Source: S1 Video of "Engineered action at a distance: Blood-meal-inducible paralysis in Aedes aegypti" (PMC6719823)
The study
The authors combine two transgenes in adult female mosquitoes. VgA1-tTAV uses a VitellogeninA1 promoter to make the activator tTAV in the fat body after a blood meal. tetO-AaHIT, switched on by tTAV, encodes a scorpion toxin directed at insect voltage-gated sodium channels, fused to a gp67 signal peptide so that cells should secrete it. Tetracycline blocks tTAV. They test whether a protein made in one tissue can act on cells elsewhere.

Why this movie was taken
It documents the behaviour of females carrying both transgenes (VgA1>AaHIT), reared without tetracycline (off-tet), about 20 h after a blood meal. It is a single-panel ordinary colour video of a group of females, four in view in the first and last frames, on a pale surface. There is no fluorescent marker, printed clock or scale bar; frame interval and magnification are not stated. About half of the frames are duplicates.

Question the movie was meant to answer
What posture do these females take, and how, if at all, do they move their bodies, legs and wings at this time after feeding?

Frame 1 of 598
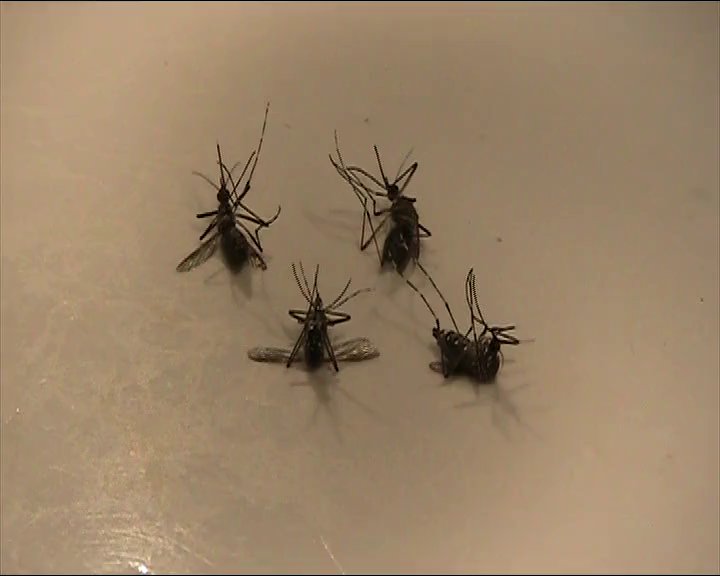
After a blood meal, an *Aedes* female's fat body becomes a secretory organ. In other work, amino acids and 20-hydroxyecdysone switch on its vitellogenin genes, and yolk-protein transcripts reach their height about a day after feeding (PMC3960487). These females tie that switch to a toxin: VgA1 drives tTAV, which, without tetracycline to block it, should drive AaHIT, and gp67 should route the toxin out into the open circulation. AaHIT is known to excite the endings of insect motor nerves through their sodium channels, so muscles contract massively and without coordination (PMC6678123). The test is whether fat-body protein reaches and disturbs neurons that did not make it.

At about 20 h, near the expected peak of the promoter, the four females have lost normal stance. A healthy female stands on her legs with wings folded over her abdomen; these lie on their backs or sides, legs in the air, some sharply bent and others stretched out. One holds both wings spread sideways, and another has a wing splayed from her body. The full-looking abdomens fit recent feeding. This posture fits lost motor control, probably from toxin, but one still cannot separate excitatory paralysis from death or anaesthesia. Twitching limbs or wings would argue for live, overexcited nerves.

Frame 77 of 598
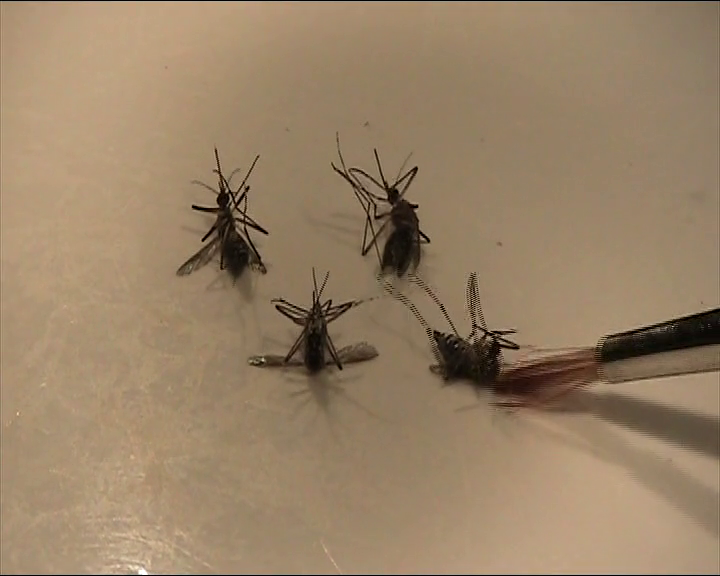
All four females are alive and their motor systems are active before any brush touches them, which rules out death and makes deep anaesthesia unlikely. The leftmost female draws in an extended leg, stretches it out again and pulls it back. The fourth female, on her side, swings her two long hind legs together, apart and across each other again and again, with her body still. The upper female twitches a raised leg, then pushes a leg end out past her abdomen tip, holds it and withdraws it. The spread-winged female shifts her front legs; both her wings turn abruptly from broad to nearly edge-on, and later one broadens again while the other stays narrow. None of this rights a body or produces a step: muscles still contract, but without useful coordination.

That fits overexcited motor axons, probably from AaHIT carried in the haemolymph; in other insects it excites motor nerve endings (PMC6678123). The wing turns probably come from small muscles at the wing hinge. Ordinary struggling by weakened females remains possible.

The brush has just reached the fourth female, so the latest jolt of her body and legs may be passive and is not yet evidence of a touch response.

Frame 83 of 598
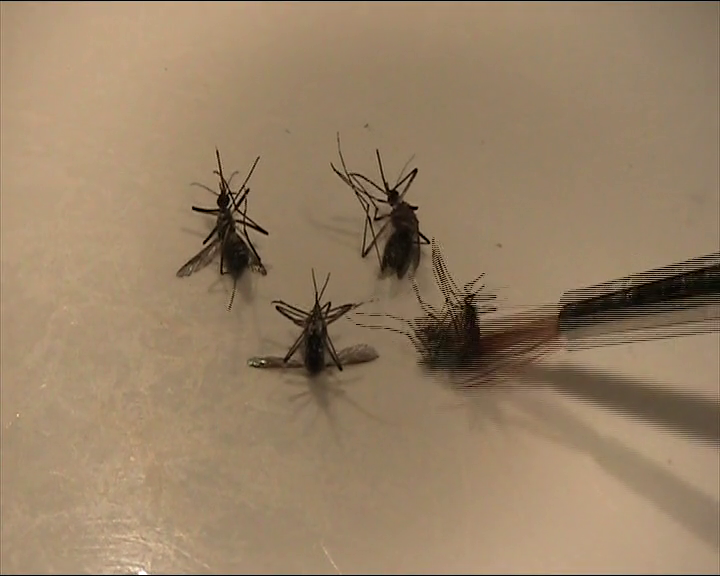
The pushed female gives no sign of an escape or a righting response. A healthy *Aedes* touched this way would normally kick off and fly; she is carried toward her neighbours by the brush, her body tipping while her long legs stay in the air and swing with it. No foot visibly plants or grips, and no wingbeat can be made out, though motion smears her outline. Since the brush supplies the force, her leg swings cannot be separated from any contractions of her own, and the interval is too short to rule out a delayed reaction.

The clearer evidence comes from the untouched leftmost female, which shoots a leg out past the tip of her abdomen and keeps it there while the rest of her body stays still. One limb firing alone, with no matching movement in the others, fits irregular motor-axon discharge, probably from AaHIT, better than a coordinated attempt to turn over. The other two females hold their postures, so activity appears intermittent.

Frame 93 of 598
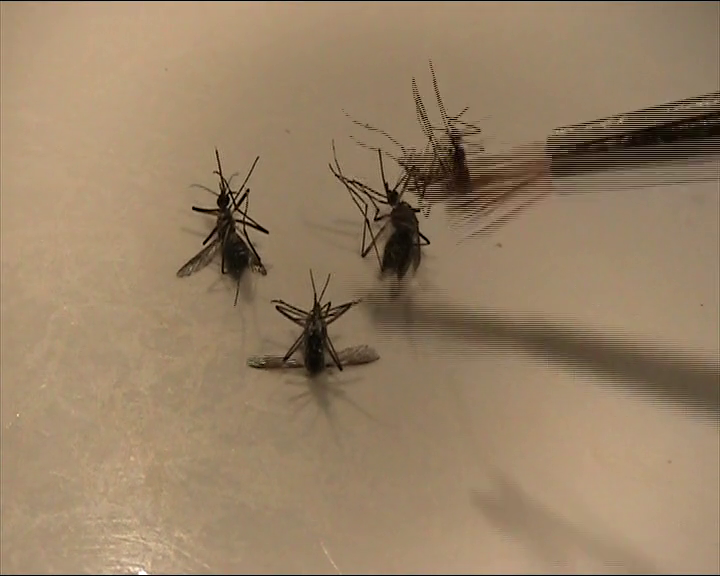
The fourth female still shows no organised motor response, even when the brush seems to lift her clear of the surface, judging by how far its shadow separates from the tip. In many insects, losing foot contact triggers flight; she makes no recognisable wingbeat as she is carried past her neighbour's abdomen to beyond that female's head. Her long legs travel with her in much the same splayed arrangement, with no visible kicking against the bristles. Sustained, uncoordinated contraction from overexcited motor axons could hold them this way, but so could limp legs dragged along, and motion blur would hide fine tremor. Nothing shows whether she grips the brush or is simply caught on it.

Among the untouched females, the leftmost keeps her leg extended past her abdomen with only a slight change of angle, so that shot of movement has given way to a held posture. The spread-winged female stays still, and the upper female's legs shift only slightly, too little to call a touch response. None rights herself.

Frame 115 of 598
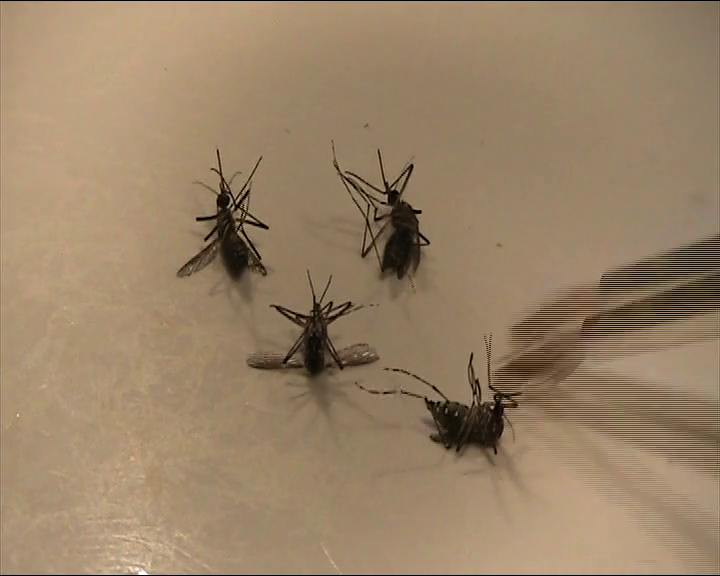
The females' motor nerves keep firing in bursts that move single limbs without producing posture. The leftmost female holds her leg past her abdomen for most of the interval, then abruptly draws it in. The upper female again extends a leg beyond her abdomen tip and largely withdraws it. The spread-winged female stretches the end of one front leg outward, and one of her wings starts to flick: it alternates between broad and narrow every few frames while her body lies still. In other flies the small steering muscles at the wing hinge contract once per nerve spike, unlike the power muscles (PMC3965378), so repeated hinge-muscle twitches could do this. With no shared rhythm between animals, this looks like independent discharges, probably AaHIT acting on motor axons, although air or vibration from the passing brush could have provoked some of it.

The fourth female is carried back down, set down and comes free as the brush withdraws, so she is not gripping it firmly. She lies on her side with her hind legs stretched past her abdomen and other legs raised, and makes no visible attempt to right herself. Raised legs suggest residual muscle tone, but such light limbs can also stay raised passively.

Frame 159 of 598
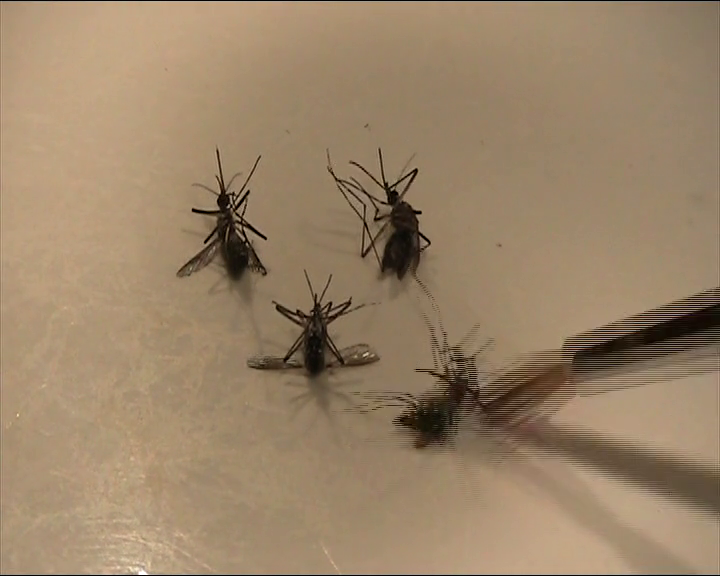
The fourth female's motor system remains active after handling: once the brush has left her, she slowly raises her outstretched hind legs into a steeper angle, and one of her raised legs is drawn in beside its neighbour. Nothing touches her meanwhile, so at least some of this is her own muscle contraction. A delayed reaction to handling is possible, but these movements plant no foot and turn no body.

The spread-winged female lies still except for one wing, which keeps flicking between broad and narrow with a cycle of roughly three to five frames; a faster vibration sampled by the camera could look the same. Her other wing hardly changes. The upper female again pushes a leg past her abdomen tip, holds it, withdraws it, spreads a front leg outward, and at the end throws the hind leg out again. The leftmost stays nearly still. Unsynchronised activity, with nothing touching these animals, fits motor axons discharging irregularly, probably under AaHIT, though the movie has no toxin-free control.

When the brush pushes the fourth female again, her body tips and her legs blur, with no recognisable wingbeat or righting; that motion may be passive.

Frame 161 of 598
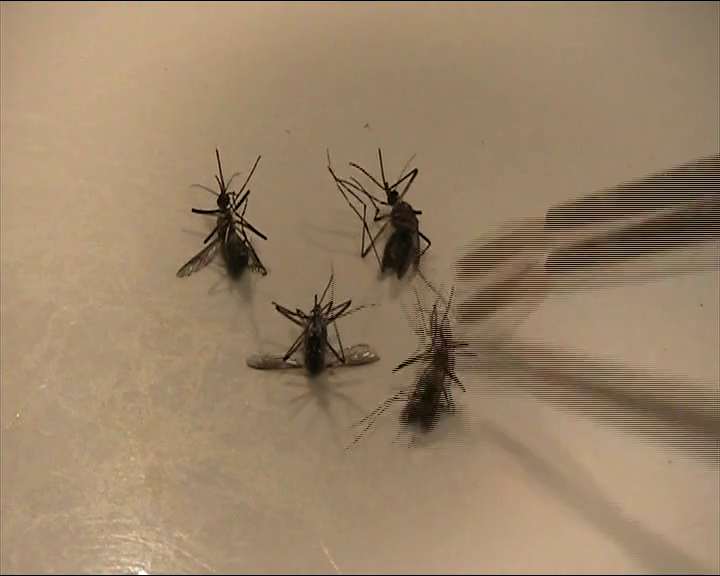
The fourth female turns under the brush without any visible bracing, kicking or wingbeat of her own. Her abdomen and thorax swing into line, with her head toward the upper female, and her long hind legs trail out to the side as the bristles lift away. The brush supplies this movement, so it says little about her motor nerves. The interval is only two frames long and she is smeared by motion, so fine tremor or a slightly delayed response could be missed.

The spread-winged female moves at the same time. One folded hind leg unfolds from beside her abdomen, its long end swinging up past her head, and one of the two slender appendages ahead of her head drops from view, while her body stays put. That is probably another isolated limb contraction, fitting irregular motor-axon discharge. However, her neighbour is being pushed close by, so contact or vibration may have triggered it. The upper female keeps her hind leg thrown out past her abdomen, its end now among the fourth female's raised legs, so contact may be moving it. The leftmost holds her posture, and nearby disturbance evokes no shared escape or righting response.

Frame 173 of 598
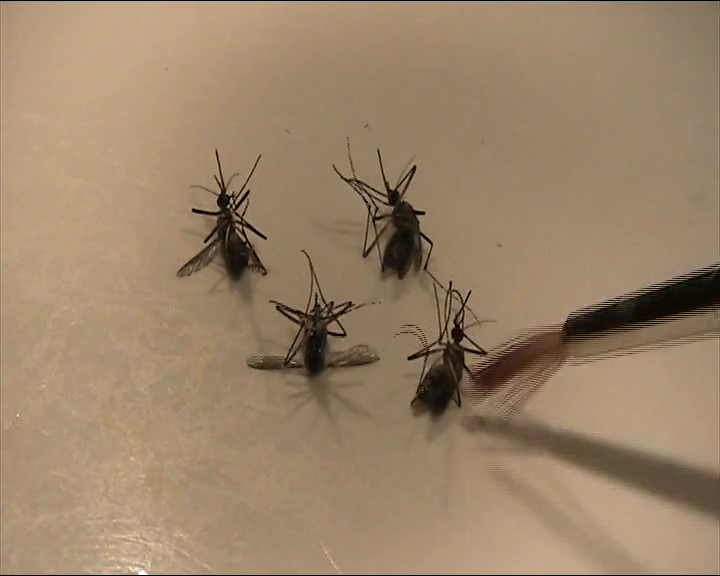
The fourth female's motor nerves are driving her leg muscles, even though she cannot turn that force into stance. Once the brush lifts clear, her trailing hind-leg ends swing out toward her neighbour's wing and keep drifting upward while her body lies almost still. As the bristles return to her side, the legs curl sharply upward on the side away from them. Her body has hardly shifted, so contraction explains this better than a passive push. A touch-evoked reflex is possible, but the timing cannot separate it from a spontaneous discharge, and no foot plants and no wing beats.

The spread-winged female carries the unfolded hind leg across her midline and holds it there, while one wing still flicks slightly and the other stays broad. The upper female parts the ends of two raised legs. The leftmost stays still. These unsynchronised single-limb movements occur mostly with the brush away from the animals, which strengthens the case for self-generated motor firing, probably AaHIT-driven, though weak struggling could look similar.

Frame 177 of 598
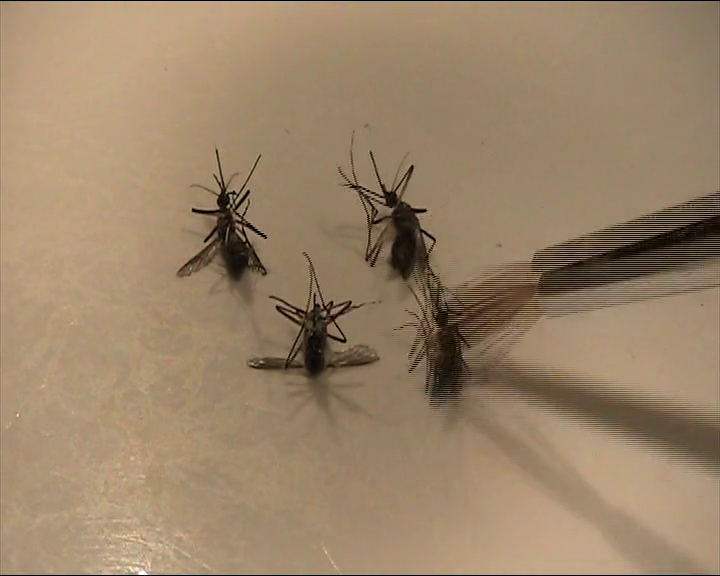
The fourth female again yields to the brush without mounting a righting, gripping or flight response. For the first half of the interval the bristles rest against her side and her body stays put, her curled legs still held clear on the far side. Once the brush drives toward the upper female, her body and legs are swept along with it. That sweep is passive as far as one can tell, and the motion blur would hide a twitch or tremor.

The upper female turns slightly at the same moment, her head and abdomen swinging in opposite directions and a wing coming into view along her side. Her hind leg already lay against the fourth female's raised legs, so she was probably levered round by that contact rather than by her own muscles. She does not kick free or take off, although her neighbour is pressed against her. The two untouched females show at most a slight leg twitch, so this brief interval adds little about toxin-driven firing.

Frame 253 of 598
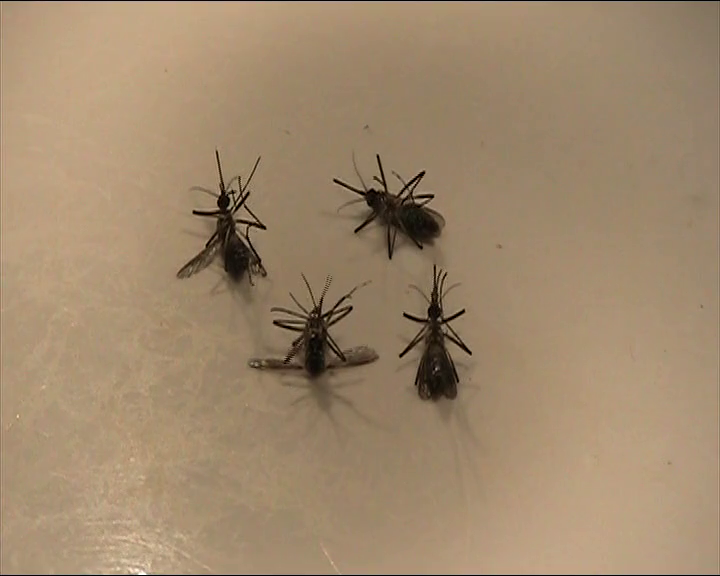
The fourth female's motor nerves stay active once the brush leaves her. Her forward-stretched legs are spread wide, then pulled in beside her head, a hind-leg end slides past her abdomen and back, and her forward legs keep flicking while her body lies still. Her legs and wings now look nearly symmetrical, but she takes no step and beats no wing, so this is not evidence of recovered stance.

The spread-winged female draws in her long raised legs and moves both wings with nothing touching her: one turns edge-on and later reopens and closes in steps, the other lifts briefly. This strengthens the case for self-generated firing, probably by AaHIT-affected motor axons, although weak struggling could look similar.

The upper female swings round under the bristles and keeps turning for a few frames as they lift, one wing raised and smeared. That could be a brief wing vibration, but the bristles may be dragging the wing. She then keeps her new orientation with small leg shifts. When the brush next passes over the leftmost female without visible contact, she flings a long leg out sideways toward the upper female and folds it back, but does not flee; the disturbance may have evoked it.

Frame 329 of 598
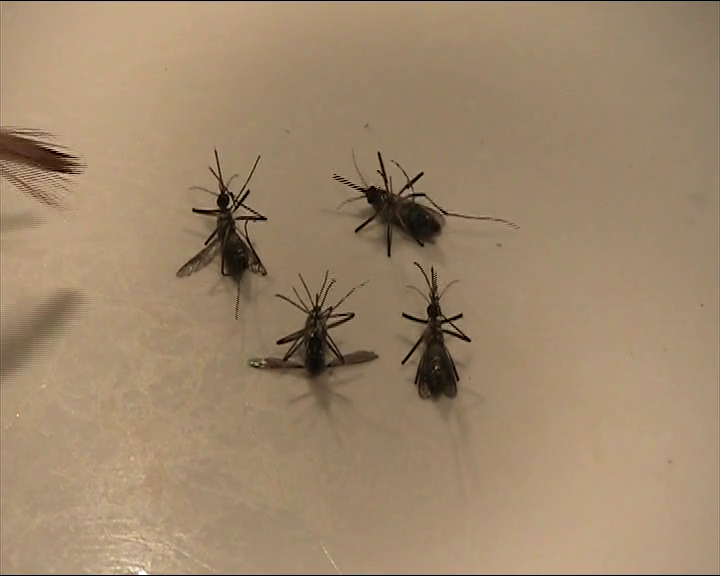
The females' motor nerves keep driving leg muscles through a long stretch with no brush near them, so the firing is probably self-generated. The upper female shoots a hind leg far past her abdomen and holds it there for most of the interval, its end only rising and dipping slightly. The leftmost repeatedly pushes a leg beyond her abdomen tip, partly withdraws it, then extends it further. The fourth female parts and closes her forward legs, and the spread-winged female unfolds bent legs while one wing snaps closer to edge-on and stays there.

Held extension in one animal and repeated flicking in another, all on nearly motionless bodies, fit prolonged and bursting motor-axon discharge, probably from AaHIT exciting motor nerve endings. The wing again tilts rather than beats, suggesting hinge-muscle activity without flight-muscle drive. Weak struggling could produce some of this, but nobody rights herself or walks. The brush returns only at the end, still clear of them.

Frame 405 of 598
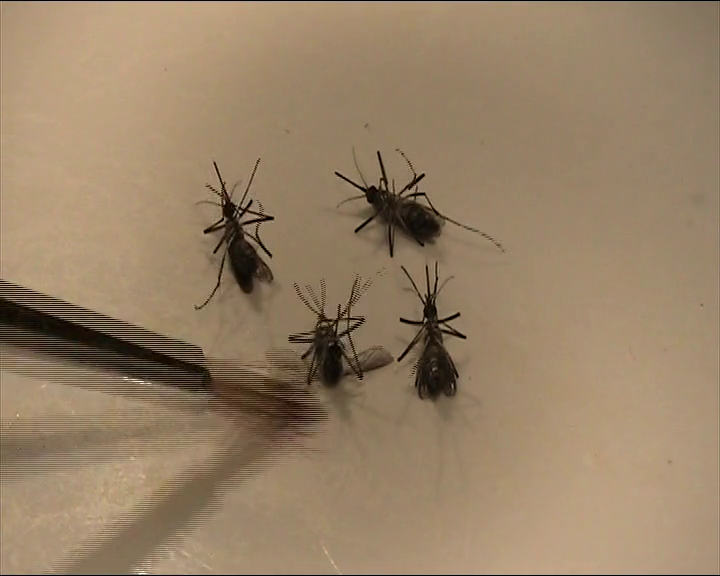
The leftmost female, now handled directly, moves her legs vigorously but makes no escape. The brush reaches her head and she is next seen rolled and turned, probably pushed, with both hind legs flung out, one reaching her spread-winged neighbour. Once the bristles have gone, she pulls those legs in while her body stays nearly in place, so her own muscles are working. She flicks a hind leg sideways again before the brush comes back to her, stretches the other as it arrives, and is still moving legs as it leaves. Touch may have evoked some of this, so sensory input could still reach her motor neurons, but the output neither rights her nor starts flight.

The spread-winged female lifts and spreads her long legs soon after her neighbour's leg reaches her, long before the brush shoves her, so a touch-evoked or coincident contraction is likely; her later tilt and wing changes are probably largely passive.

The other two are better evidence for self-generated activity. The fourth female pushes a hind-leg end past her abdomen and withdraws it, and the upper female's hind leg stays extended while its end rises, then drops. Such sustained extension fits prolonged motor-axon firing, probably from AaHIT.

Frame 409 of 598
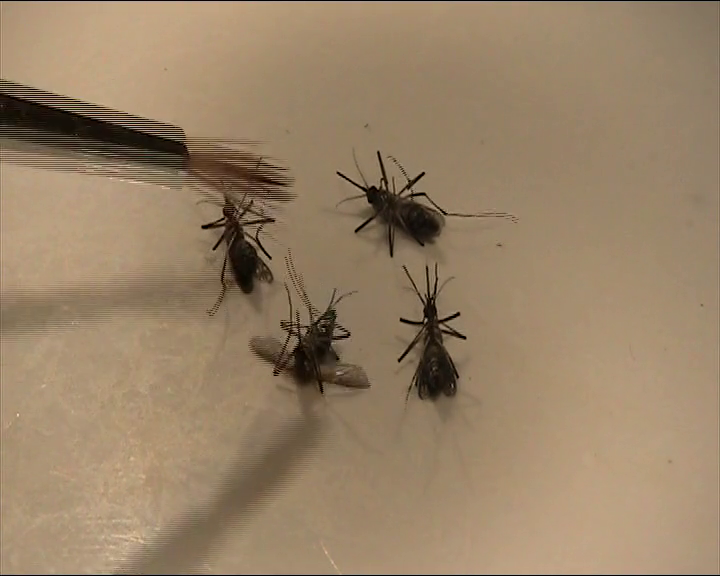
The spread-winged female is turned by the brush without any recognisable wingbeat, grip or righting of her own. The bristles press into her side, tip her up with one wing swept upward and her legs bunched in the air, and let her drop back close to where she lay. As they lift away she lies tipped, her abdomen swung round, both wings spread flat and her long legs reaching toward the leftmost female. Her legs were already moving quickly before the hardest push, but blur during the sweep hides whether they braced or twitched. Her open wings were exposed by the turn, so they are not evidence of flight-muscle activity.

The leftmost female's body hardly moves as the brush passes along her to her head. Her trailing hind leg swings slightly toward her abdomen, but the brush had just crossed its tip, so this may be passive.

The untouched upper female again gives the cleaner evidence: the end of her extended hind leg rises steadily while her body stays still. That fits ongoing motor-axon discharge, probably from AaHIT, although disturbance from nearby handling cannot be excluded.

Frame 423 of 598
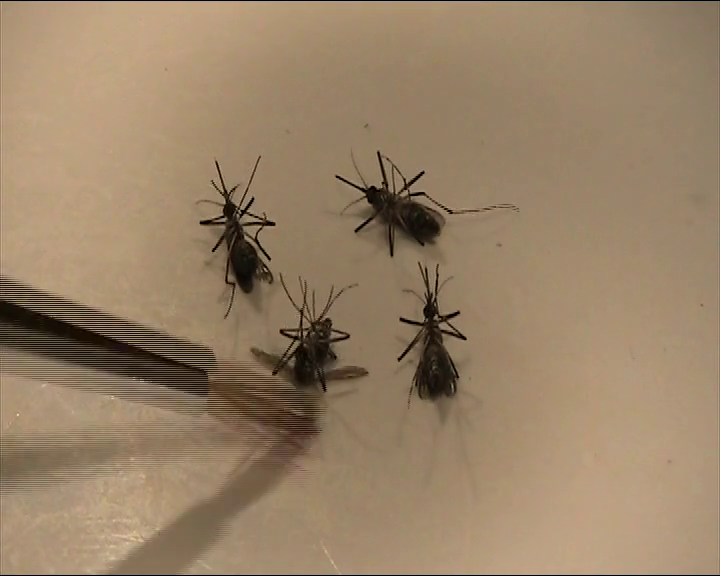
The spread-winged female's own muscles seem to be moving her wings and legs soon after the brush has left her. Her long legs, flung toward the leftmost female, draw back and fan out above her body. Both wings turn from broad to nearly edge-on; one briefly foreshortens with a rapidly moving edge, then reaches outward again. Hinge-muscle contraction probably contributes, but her tipped body may also be settling after the push, which would tilt the wings passively. There is no sustained wingbeat and she rights nothing.

The leftmost female flicks the ends of her forward limbs after the brush has passed, while her bent, trailing hind leg holds its position. The upper female keeps her hind leg extended with little further rise, and briefly jerks a front limb. Brief flicks alongside held extension continue the pattern expected of bursting and prolonged motor-axon discharge, probably from AaHIT. The fourth female merely brings her forward legs closer together. The brush ends beside the spread-winged female's abdomen, without a clear response yet.

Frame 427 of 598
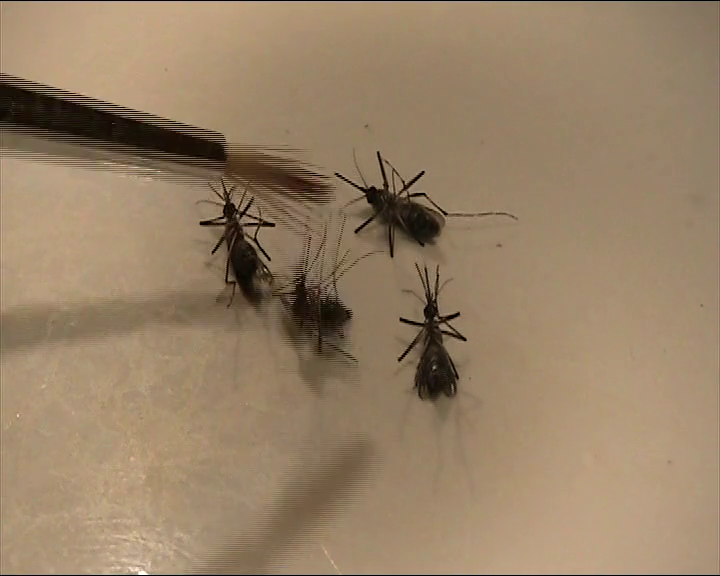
The spread-winged female offers no visible resistance as the brush carries her into the gap between the leftmost and upper females. Her body tips and turns until her abdomen points toward the fourth female, while her long legs stay bunched in the air and trail toward the upper female. No foot plants, no wingbeat can be recognised, and she does not right herself. Her body and legs are still moving as the bristles clear her, but so soon after release this could be rocking or recoil rather than muscle contraction.

The leftmost female keeps her body and visible leg posture almost unchanged as the brush crosses over her. Contact is uncertain, so this is not a failed touch reflex, but a large moving object overhead evokes no escape either. The upper female's hind leg stays extended, its end sinking only slightly, which continues the sustained extension that probably reflects prolonged motor-axon firing under AaHIT. The fourth female seems only to tuck a leg end in beside her abdomen.

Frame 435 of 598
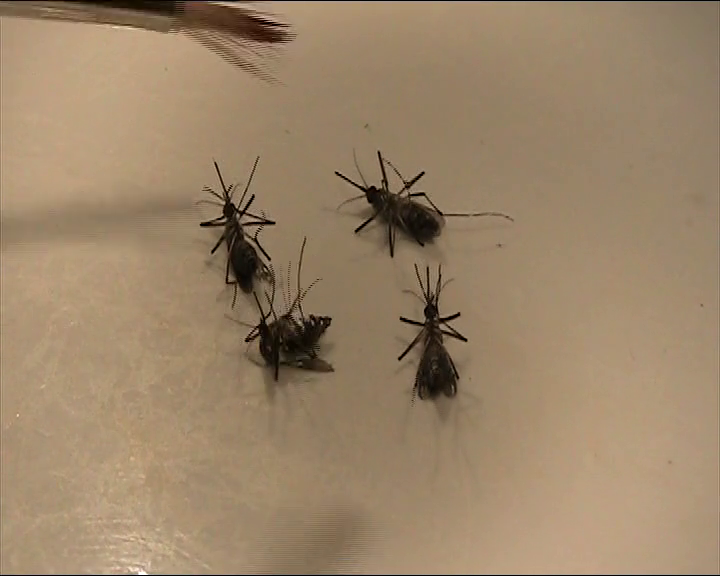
The spread-winged female cannot hold even the propped position the brush left her in. With the bristles already clear she stays briefly still, her body raised clear of the surface as the gap to its shadow shows, then drops abruptly, her head end swinging down and away from the upper female, and settles on her side with a wing low against the surface. The pause makes simple recoil from the push less likely. Toppling from an unstable pose explains the drop best, though a leg or hinge-muscle burst could have started it. Her raised legs are still moving quickly afterward while her body is much steadier, which better supports motor-axon discharge. She takes no step and shows no sustained wingbeat.

The leftmost female flicks a forward leg and the appendages beside her head while her body stays still; her neighbour's legs now lie close, so contact may contribute. The upper female holds her hind leg extended and twitches a raised leg, and the fourth moves only a hind-leg end. These small, unshared movements fit continuing AaHIT-driven firing, probably.

